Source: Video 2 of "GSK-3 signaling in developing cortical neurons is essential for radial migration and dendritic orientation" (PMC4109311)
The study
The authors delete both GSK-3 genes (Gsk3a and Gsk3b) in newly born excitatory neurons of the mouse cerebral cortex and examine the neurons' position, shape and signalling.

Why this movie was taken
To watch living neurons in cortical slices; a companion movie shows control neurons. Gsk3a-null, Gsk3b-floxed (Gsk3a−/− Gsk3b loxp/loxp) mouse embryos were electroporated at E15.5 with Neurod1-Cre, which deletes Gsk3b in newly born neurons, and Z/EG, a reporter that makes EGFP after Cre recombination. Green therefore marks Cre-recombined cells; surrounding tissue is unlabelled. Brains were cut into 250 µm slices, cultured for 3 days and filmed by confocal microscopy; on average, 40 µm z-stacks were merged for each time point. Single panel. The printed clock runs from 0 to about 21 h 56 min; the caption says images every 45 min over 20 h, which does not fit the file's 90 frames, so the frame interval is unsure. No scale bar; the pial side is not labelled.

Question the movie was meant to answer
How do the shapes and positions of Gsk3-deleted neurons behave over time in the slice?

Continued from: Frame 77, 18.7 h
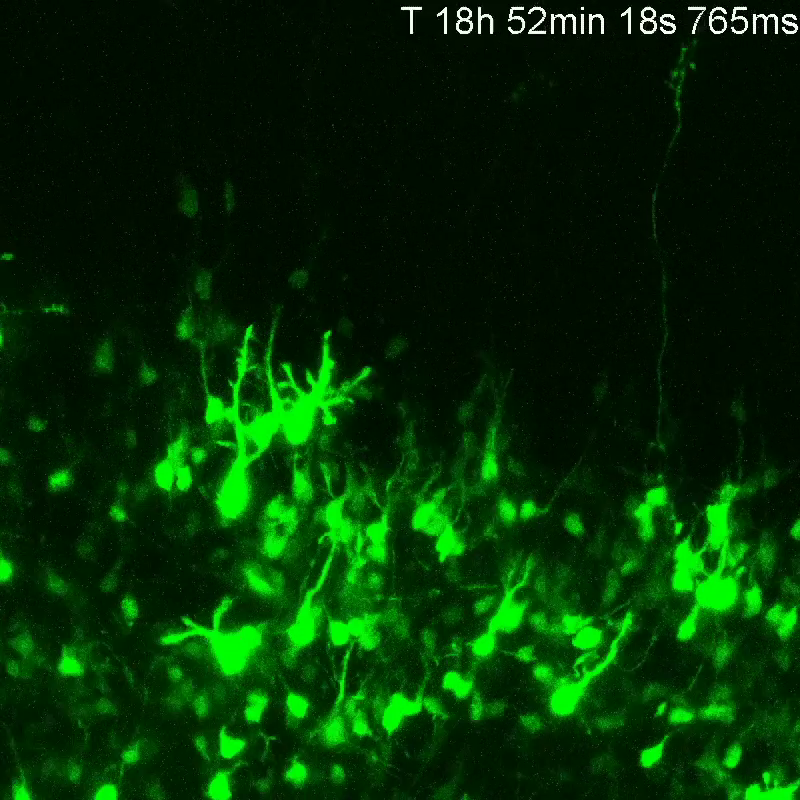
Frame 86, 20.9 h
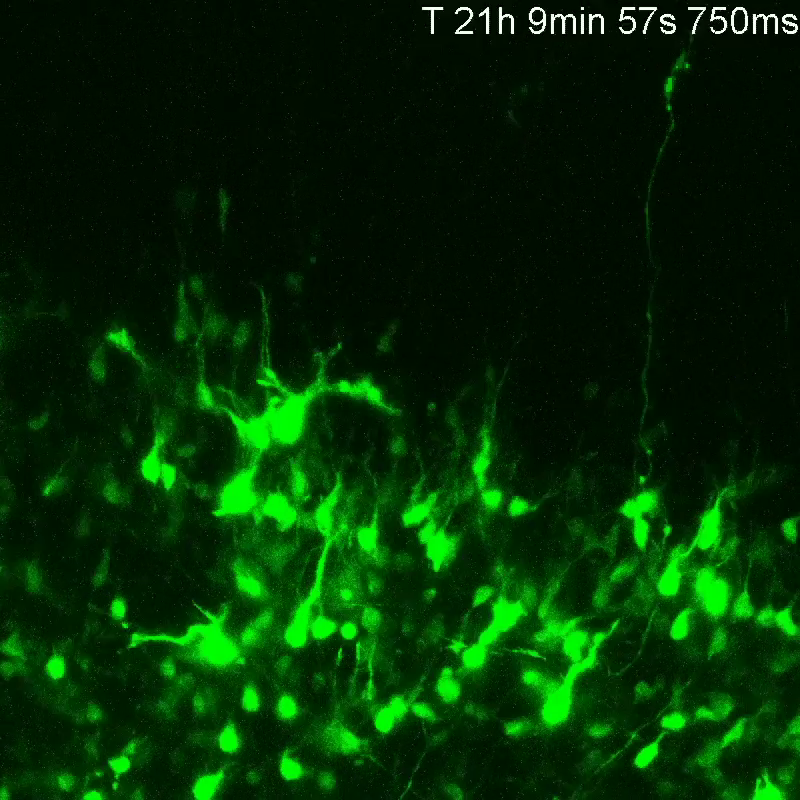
The deleted neurons keep changing which process dominates, and their somata still do not climb. The deep neuron's long outward stem thins by 19 h 38 min on the printed clock and is gone by 20 h 24 min, but its soma turns hazy at the same time and short beaded strands remain nearby. The cell may therefore have left the imaged depth or be degenerating, so this loss is weak evidence of failed branch selection.

The outer edge gives clearer evidence. The crown is reduced to one dominant oblique branch by 20 h 24 min. By 21 h 10 min a long, knobbly branch runs sideways instead, while the teardrop neuron below loses its stout outward fork and broadens. The large multipolar neuron stretches sideways, then extends and partly shortens a slender lateral arm. These changes suggest that even a favoured process is not stably directed toward the presumed pia, perhaps because microtubule organisation is faulty.

The tapered mid-band neuron is the telling contrast: its process bends and straightens but persists, while its soma only drifts with the tissue. Poor nuclear pulling therefore probably adds to unstable polarity. The band's edge holds.

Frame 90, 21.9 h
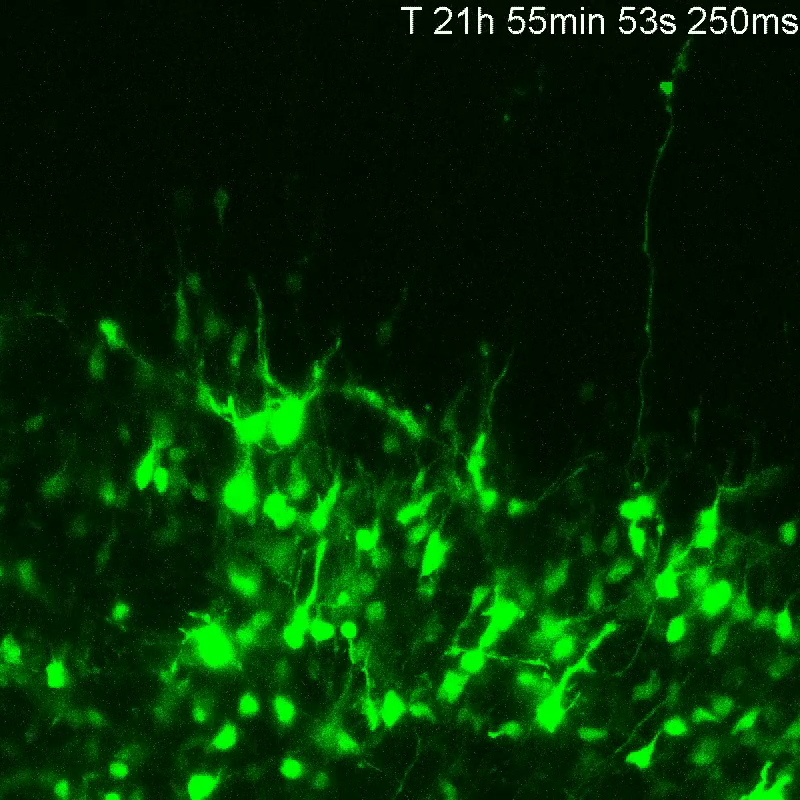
The deleted neurons end the recording still remodelling, with no collective advance of their somata. In this last 46-min step, the large multipolar neuron withdraws its lateral arm and becomes a compact soma with short spikes. At the outer edge, the knobbly sideways branch thins near its base while its far end reaches farther from the cluster. Material may be shifting toward the tip, or part of the branch may have left the imaged depth. The teardrop neuron below narrows again, so its broadening was temporary.

Polarisation also continues: a blocky mid-band neuron becomes spindle-shaped with a fine outward process, and a small neuron at the band's edge shows a long, thin oblique one. The tapered mid-band neuron keeps its process, but its soma stays put.

Across nearly 22 h, outgrowth is vigorous, whereas process stability and outward soma translocation are weak. In the companion control slice, neurons with a long leading process climb about one to two soma lengths per 45 min during active steps, so the culture conditions alone need not explain the stall. Misregulated microtubules could explain both defects, but this movie does not show them.

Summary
Newly born cortical neurons normally choose one leading process, extend it toward the pia and pull the nucleus after it. GSK-3 phosphorylates microtubule regulators that could serve both steps. Here the EGFP-labelled, Cre-recombined neurons kept remodelling for nearly 22 h while most somata made no outward progress. From 0 to 3 h, outer-edge neurons replaced combs of processes with spikes and then new combs. At 5–7 h some polarised, and the outer crown became one forked trunk, but this burst into short branches by 10.5 h. The large multipolar neuron switched arms repeatedly between 12 and 22 h. Some processes lasted: a thick oblique one from about 5 h, and a tapered mid-band one from about 16 h, yet neither soma climbed.

Soma movement was not abolished. One deep neuron climbed about one soma length at 5.3–6.8 h, then grew branches in several directions and stopped. Another travelled about two soma lengths inward at 12–14.3 h. Outgrowth was therefore vigorous, while process stability, orientation and coupling to soma movement were poor. Others report that GSK-3-deficient neurons arrest with multipolar shape and that doublecortin and CRMP2 phosphorylation falls (reviewed in PMC4231986), which makes a microtubule cause plausible; this movie does not show it.

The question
The movie answers this largely. Recombined neurons repeatedly exchange multipolar and polarised shapes, and most somata stay in a band whose outer edge does not advance toward the presumed pia. Comparing 0.0, 5.4, 10.6, 16.5 and 21.9 h shows both points. The persistent oblique process at 5.4–21.9 h shows that polarity alone does not ensure migration. In the companion control slice, over the same period, three neurons with long leading processes each climbed about seven soma lengths, by one to two lengths per 45 min during active steps. The contrast supports a migration defect, but it rests on one slice each and a few tracked cells, with different labels and no scale bars.

Drift must be separated from migration. Most of the field slides sideways, but on one flank the band's inner margin and its somata are carried about four to five soma lengths away from the presumed pia, probably by the slice spreading. Overlapping cells, focal changes and 45-min gaps prevent reliable tracking of many neurons, so other movements may be missed. Gsk3b loss was not verified in each cell, and an unlabelled pial side leaves direction inferred.

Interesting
1. One long, thin fibre runs from the band into the cell-poor tissue throughout, while other faint fibres fade. Swollen beads mark its far part from the first hours, and late in the movie it brightens and its base meets a soma at the band's edge. It is probably that neuron's leading process, though a labelled radial glial fibre remains possible. I am confident it persists, but less sure of its identity. Sparse labelling with doublecortin and nestin staining would test this.

2. The brightest cells carry most of the spiky, rapidly changing processes, while many dimmer cells look rounded or simple. One such cell reaches a thick process to a fragmenting neighbour at 3 h. Stronger Cre expression, cell clustering or a different cell type, even phagocytes, could explain this; saturation and depth may exaggerate it. My confidence is moderate for the pattern and low for the cause. Single-cell GSK-3 and β-catenin staining, with neuronal, glial and Iba1 markers, would help.

3. A compact labelled cell, intact at 2.25 h, becomes a rounded body with beads by 3 h and a group of small round bodies by 5.4 h, which dwindles to a few specks by about 8 h. This suggests death and clearance. My confidence is moderate, since focus could contribute. Cleaved caspase-3 and Iba1 staining in mutant and control slices would show whether deletion affects survival.

